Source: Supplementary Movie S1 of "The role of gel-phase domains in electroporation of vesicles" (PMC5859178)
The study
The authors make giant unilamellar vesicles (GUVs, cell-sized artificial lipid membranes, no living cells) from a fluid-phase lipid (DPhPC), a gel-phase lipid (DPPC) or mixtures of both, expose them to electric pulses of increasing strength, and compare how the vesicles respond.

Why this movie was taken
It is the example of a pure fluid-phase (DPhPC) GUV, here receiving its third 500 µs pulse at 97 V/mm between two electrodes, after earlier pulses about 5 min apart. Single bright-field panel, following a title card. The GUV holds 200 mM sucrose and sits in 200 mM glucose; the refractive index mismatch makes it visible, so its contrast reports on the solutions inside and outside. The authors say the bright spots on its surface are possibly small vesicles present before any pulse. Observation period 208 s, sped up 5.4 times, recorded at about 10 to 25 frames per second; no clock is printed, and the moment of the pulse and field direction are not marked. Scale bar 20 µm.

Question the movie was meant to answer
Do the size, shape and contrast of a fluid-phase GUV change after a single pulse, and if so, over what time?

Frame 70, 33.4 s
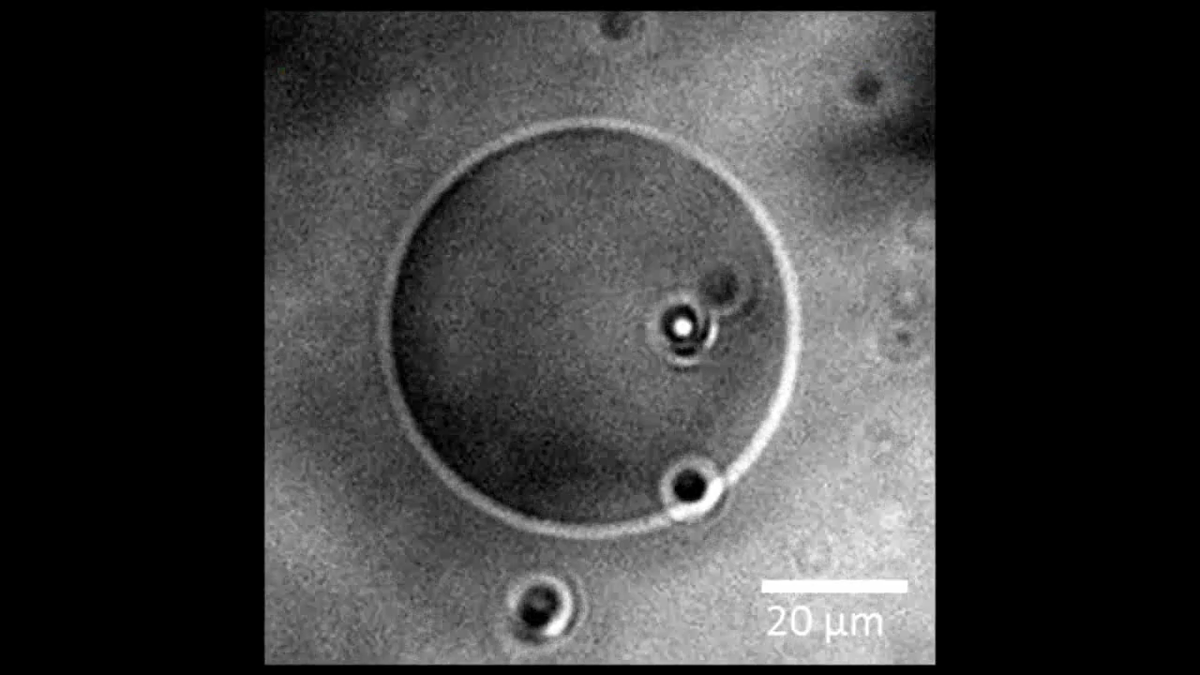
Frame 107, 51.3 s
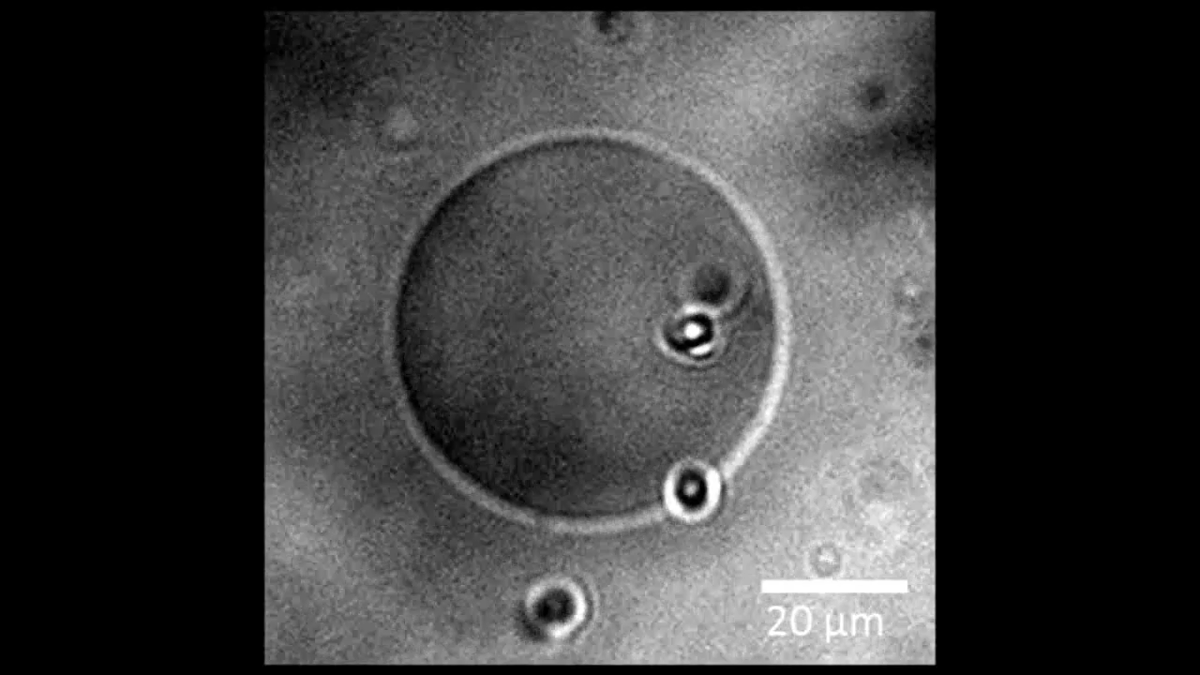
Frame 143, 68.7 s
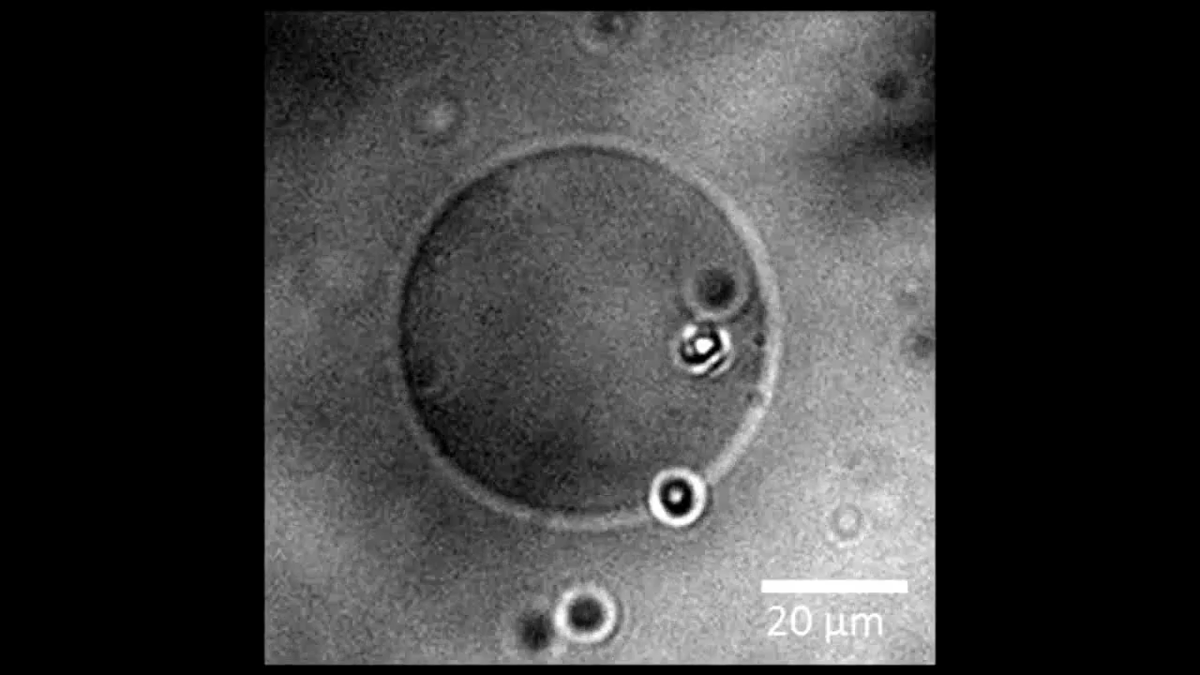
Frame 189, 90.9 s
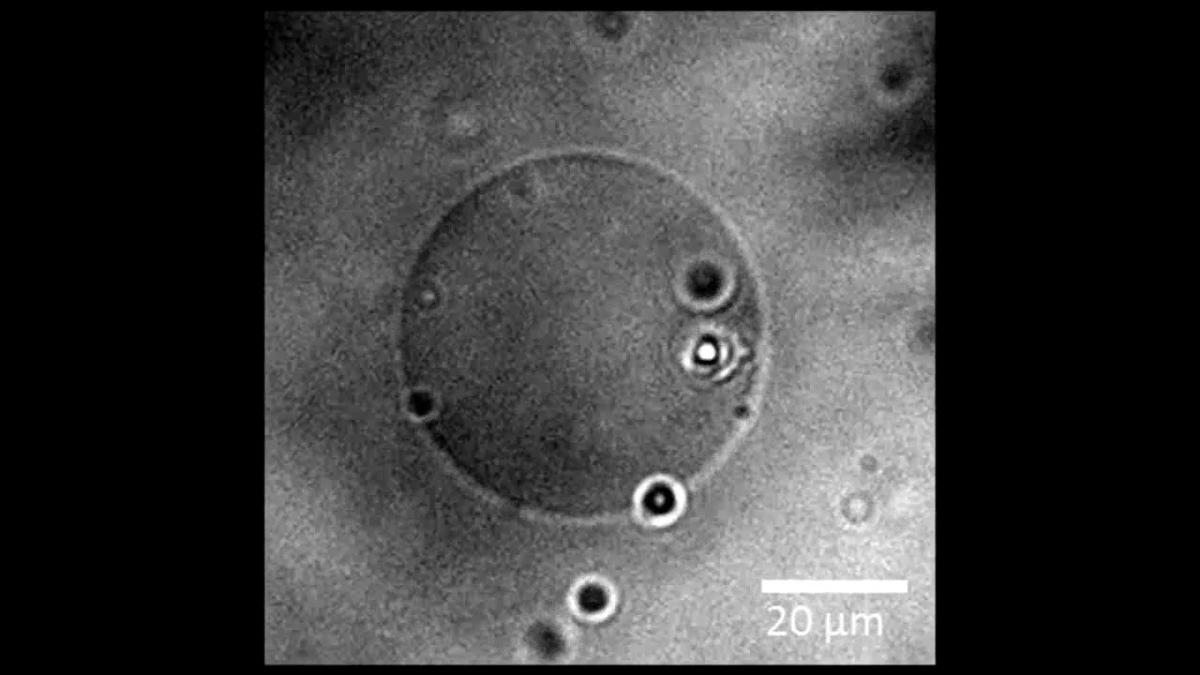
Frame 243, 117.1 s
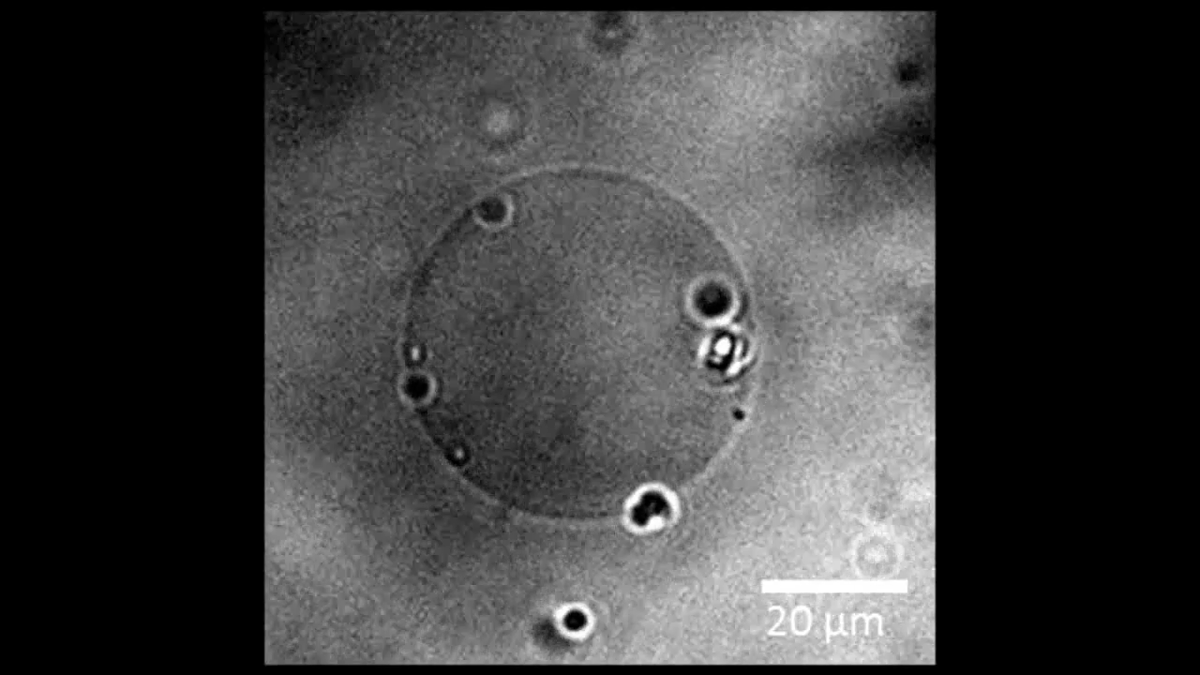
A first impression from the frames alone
The cathode-side spot becomes steadily more complex from the first post-pulse frames. The spot is a simple bright centre with a ring before the pulse. At 29.5 and 33.4 s an extra arc appears on one side, by 41 to 51 s it has two lobes, by 65 s several, by 95 s a string of side lobes toward the rim, and after the gap it is a compact multi-lobed cluster several micrometres long on the membrane. The growth in complexity parallels loss of membrane area and starts before the refocus near 91 to 94 s, making this the best visible candidate for a site where lipid accumulates. Rotation, defocus or other small vesicles drifting in could also produce it.

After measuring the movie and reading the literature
A vesicle's surface spot changes as it shrinks
After an electric pulse, one bright spot on one shrinking artificial vesicle turns from a near bull's-eye into a lumpy cluster, but similar changes also occur in this film while the vesicle keeps its size, so it is untested whether the spot gained any lipid.

Not tested, and not testable on this film: whether the spot gains lipid. That needs labelled lipid and z-stacks through a pulse. Everything below concerns one spot on one vesicle in one movie; none of the five other movies opened offers a usable repeat.

The vesicle shrinks from a radius of 29.6 to 23.6 µm after its third pulse, losing about 36% of its surface. A bright spot on the cathode half changes at the pulse. All 21 image pairs before it are nearly identical; the pair spanning the pulse is not. The lower rim vesicle, debris and rim change little, though the dark vesicle beside the spot is disturbed too. So something local moved or rearranged. The change is in the outer arcs; the core alters only from about frame 85. One-sided arcs were already present, and the authors' picture from before any pulse appears to show the spot elongated.

The pulse step is not the largest. Among 218 pairs, frame 180 to 181 is larger, with no pulse and no change of radius or position: a ring with a double core becomes several lobes, while nearby dots fade and sharpen as in a refocus. The second spot also turns from lobed to clean ring and back while the radius stays at 23.61 ± 0.03 µm. Lobes can thus appear without membrane loss.

Nor is the rise steady. Asymmetry jumps, relaxes, reaches 0.96, drops to 0.68 and recovers while the vesicle keeps shrinking. The outline is about as long at the end as at the start, with larger and smaller values between; defocus confounds this. Meanwhile, if it sits on the sphere, the spot tilts from about 29° to 53° before the gap and about 63° after.

I infer that changing view of a pre-existing compound object is the main cause, at about 50%. Several results go against it: asymmetry does not follow the tilt after frame 120, the second spot cycles without any such tilt, and the final cluster stays lobed throughout, even while the second spot is a clean ring. Lipid gain, about 30%, remains open. The paper shows DPhPC vesicles shedding membrane into attached vesicles and tubules, but treats these spots as pre-existing and irrelevant to area. A dark vesicle joining the spot is a third contributor. What is left as new is a time course of one spot, with its cause unknown.

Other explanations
1) Lipid expelled by the pulse accumulates at the spot, alone or with change of view (about 30%). FOR: onset with the pulse; about 4,000 um2 of membrane lost; final cluster remains lobed for all 150 post-gap frames and scores highest; over all post-pulse frames index rises as radius falls (Spearman -0.37 to -0.43); confocal shows attached vesicles/tubules in DPhPC GUVs, one outward cluster on the cathode side (Fig. 3C). AGAINST: after frame 120 that relation vanishes (+0.10 to +0.27); index falls 0.96 to 0.68 during shrinkage; footprint rises and falls; cluster lies mostly inside the rim line. 
2) Other small vesicles joining (about 15%). FOR: a dark vesicle abuts the spot by 220-258 and is not separate after the unseen ~1 min gap; small dark bodies lie near that rim. AGAINST: early changes precede contact.
3) Whole-field focus jump at 61->62: disfavoured by controls.
4) Splice or duplicate frames: rejected. Remaining about 5%: unlisted.

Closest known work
Nearest opened: PMC5859178 (source; passages, Figs 2-3, supplement): DPhPC GUVs lose membrane into attached vesicles/tubules after pulses. Same lipid and effect; what is left as new is only the time course of one pre-existing spot, with lipid gain unproved. PMC8188222 (opened, passages): POPC:POPG GUVs leaky or partly bursting after DC pulses, with tubules where the pore closed; charged lipids, no pre-existing spot. PMC6544639 (opened, passages): cumulative shrinkage of empty GUVs under pulses; no spots found. Portet et al. 2009, cited by the source, was not found in the search and not read.

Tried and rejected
Two circle fits latched on to background, discarded for a check, checked by overlay. Rim width too noisy for a focus curve. Lobe count shows no trend (window means 4.1-6.0), which does not support growing lobe number. The 34 px radius in a check could include the neighbour; repeated at 18, 22, 26 px. Lower-spot index before the gap is noisy (tracking catches rim), so only its post-gap cycle is used. The claim that the pulse step is the largest change failed and was dropped. The left-rim control in a check is unsteady (0.77-0.90) and unused. Paper passages were requested early, before measurements were complete.

